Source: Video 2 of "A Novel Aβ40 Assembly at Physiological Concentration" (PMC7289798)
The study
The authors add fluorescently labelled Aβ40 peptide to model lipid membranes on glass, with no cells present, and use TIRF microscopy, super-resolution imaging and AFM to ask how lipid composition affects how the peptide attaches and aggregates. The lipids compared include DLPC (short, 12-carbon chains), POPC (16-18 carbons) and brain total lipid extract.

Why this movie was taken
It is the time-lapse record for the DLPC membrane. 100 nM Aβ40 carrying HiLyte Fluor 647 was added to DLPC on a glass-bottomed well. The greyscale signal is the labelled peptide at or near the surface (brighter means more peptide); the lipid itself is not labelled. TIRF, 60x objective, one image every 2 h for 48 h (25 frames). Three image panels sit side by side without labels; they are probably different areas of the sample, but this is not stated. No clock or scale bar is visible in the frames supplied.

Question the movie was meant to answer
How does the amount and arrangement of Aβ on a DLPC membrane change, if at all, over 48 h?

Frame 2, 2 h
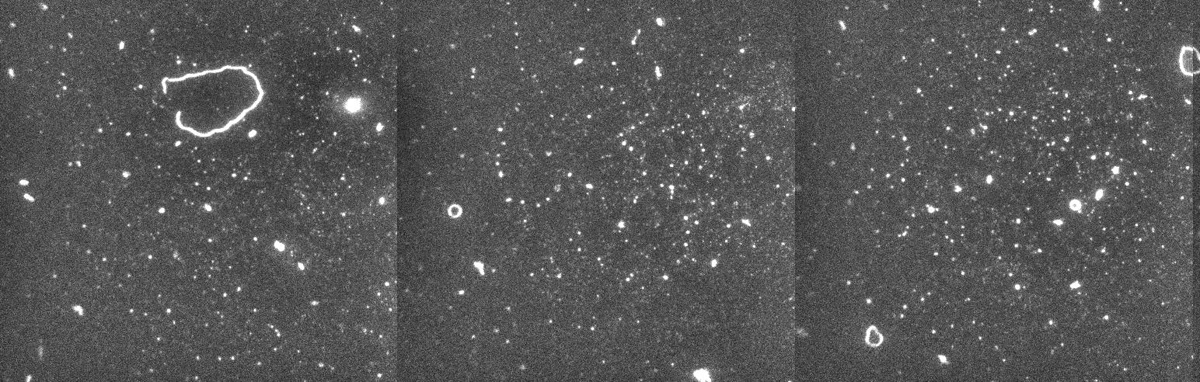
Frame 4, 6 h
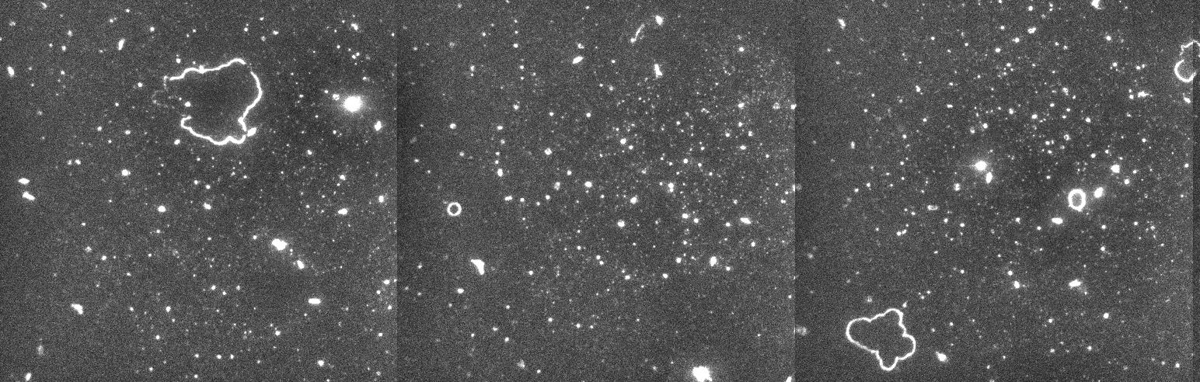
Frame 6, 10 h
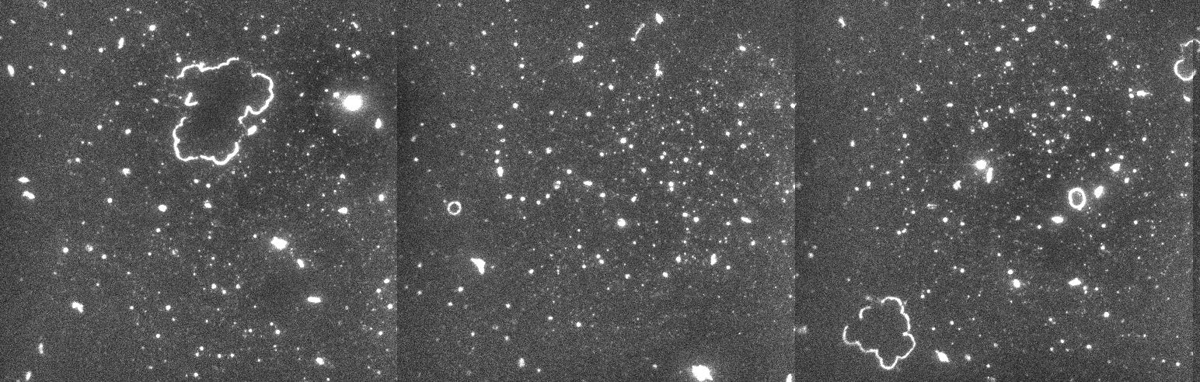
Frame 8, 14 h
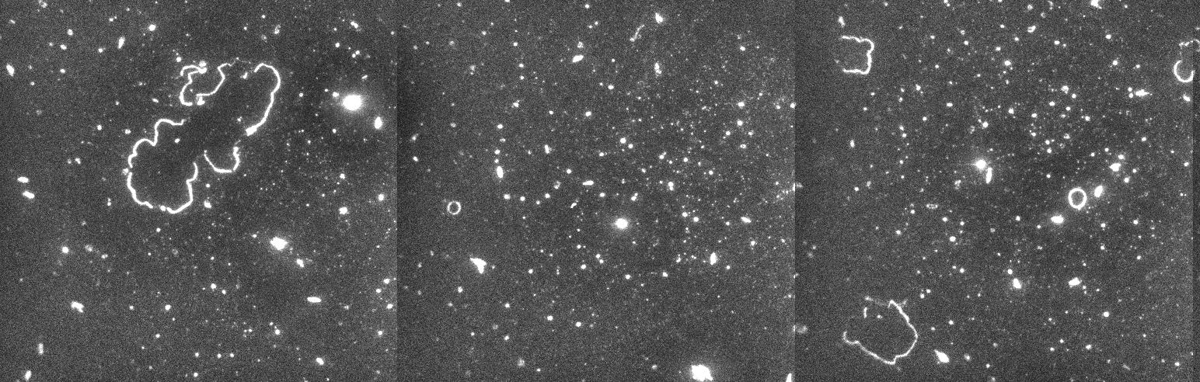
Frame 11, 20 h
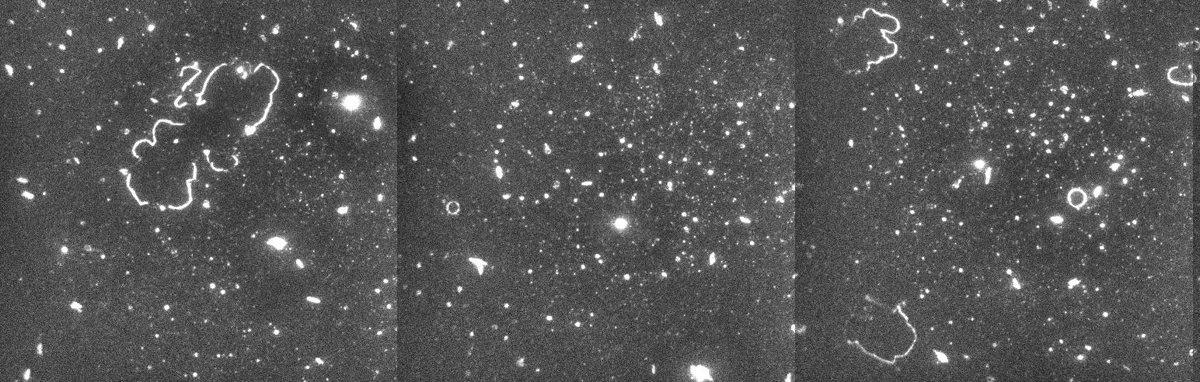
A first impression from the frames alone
The larger loop sites in view leave a late peptide-poor patch, but the patch covers only part of the former interior and can sit where the rim was faint. Seen: sharp late dark patches lie within the former large loop and at the bracket and lobed-loop sites. A further dark patch at the third area's edge, by 46 to 48 h, matches the partial loop there and was not noted before. A tiny dark patch beside a deposit also matches the bottom of the large loop's vanished lower lobe. The small rings that closed leave no obvious patch. At the lobed loop, the patches lie mainly along its upper, broken, peptide-poor side, while the bright cup contracted to a point away from them. The bracket's bright rim was gone by 28 h, yet its site reappears as a beaded outline and then a patch. Inference: the boundary can persist with little visible Aβ, so bright rim and boundary are separable; bright Aβ may mark mobile or freshly exposed edge.

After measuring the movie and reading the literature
Late dark patches match faint earlier outlines
At four of four sites of large amyloid loops in one movie, late dark patches fill only about a fifth of the ground that all the bright rims had spanned, and at three of these sites the patch border follows a faint beaded outline seen hours earlier rather than the last bright rim.

The limits come first: this is one movie, lipid is unlabelled, and no other movie opened runs 48 h on DLPC. What the dark patches are made of cannot be tested here.

When labelled Aβ40 sits on DLPC, it draws bright loops that grow, break and shrink. In the last hours the surface takes up peptide, except for sharp dark islands. The first reader noticed that these islands sit at the larger loops' sites without filling them.

This holds at four of four large-loop sites. After correcting drift and illumination, 99% of dark-patch pixels lie within the envelope of earlier rims, against 9% on average for shifted copies and none of 5000 as high. Yet they fill only 22% of that envelope. Three of three small rings left no dark spot at 48 h. The brain-lipid movie gives no patches with the same detector. Because every frame is rescaled to the same mean, 'peptide-poor' means relative to the surroundings.

Where do the borders lie? The lobed loop first enclosed its later patches, but by 30 h the bright cup overlapped 3% of them; at the bracket only 9% remained by 26 h. A direct comparison shows that at three of four sites the border follows a faint beaded line at 34-40 h (z 3.2-4.0, no shift of 180 as good), whereas the bright rim fits no better than chance after 14 h. At the bracket the line is measurable from 4-10 h and stands beside the displaced rim, so it persists rather than reappears. The field-edge site fails this test. Against a clean split, the bright rim did lie on part of the border early, at 6 h (lobed) and 12-14 h (bracket); the faint line there may be what an early rim left behind.

The simplest reading is that Aβ decorates membrane edges, some of which move and collapse while others stay with little peptide, and that the areas they bound resist late adsorption: about 60%. Pores in an upper bilayer and a peptide footprint are the rivals. That bright peptide marks fresh or mobile edge is only a suggestion, clear at one site.

The source paper already states that loops coincide with dark patches and proposes lipid detachment; Figure 2d-f shows it for one area. New are the measured partial coverage, the other sites, the small-ring negatives and the border match: a modest refinement, not a new phenomenon.

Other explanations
1) Loops are pores in an upper bilayer, and the islands are remnants of a layer with different affinity. For: scalloped outlines resemble floral ruptures with pinned remnants in double bilayers (PMC5102442). Against: nothing decisive; lipid was not labelled, so which side of the rim carries lipid is unknown. About 20%.
2) A peptide footprint: Aβ left by an early rim, or lining the ground, blocks later adsorption without lipid. For: faint beads; early bright rim on the border at 2 of 4 sites. Against: interiors are smooth, and most once-enclosed ground, including 3 of 3 small rings, is not dark. About 15%.
3) Illumination, scaling, bleaching or focus artefact. Scaling exaggerates darkness and shading makes blurred blotches, but sharp patches are panel-specific and beat 5000 of 5000 shifts. Below 3%.
4) Patches formed after 40 h independently of loops. Contradicted by co-location (4 of 4) and by the earlier outline (3 of 4). Not excluded for the field-edge border. Below 3%.

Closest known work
Nearest: PMC7289798 (source, read) reports the same coincidence and mechanism. Left as new: the measured partial coverage (22%), and the border match to a faint static outline at 3 of 4 sites with the bright rim elsewhere.
PMC5102442 (passages read): floral ruptures in supported double bilayers with pinned remnants; no Aβ, no late adsorption.
PMC12735085 (passages read): Pep-1 binds and erodes POPC patch edges by AFM; other peptide and readout.
PMC7695401 (passages read): Aβ and brain-lipid bilayers; no loop-to-patch link in those passages.
PMC9097520 (abstract only): patch-edge stability on glass. Searches 24, 25, 29, 30, 31, 36 and 37 found no other report of loop sites becoming dark patches.

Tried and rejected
Contrast without masking bright rims was swamped by nearby rims, so masking was used. An overlay script returned no output. A first dark mask without panel-median shading correction was polluted by field margins. Early interior darkness: not a reliable predictor after masking (mostly |z| below 1.5 until 34-40 h), so dropped. Field-edge border: not significant in any period. Three of nine pieces fall below z 2 at 34-40 h and one is unmeasurable. Multiple periods and frames were tested, so single p values of 0.02-0.03 are weak. An absolute loss of peptide cannot be claimed because display is rescaled.

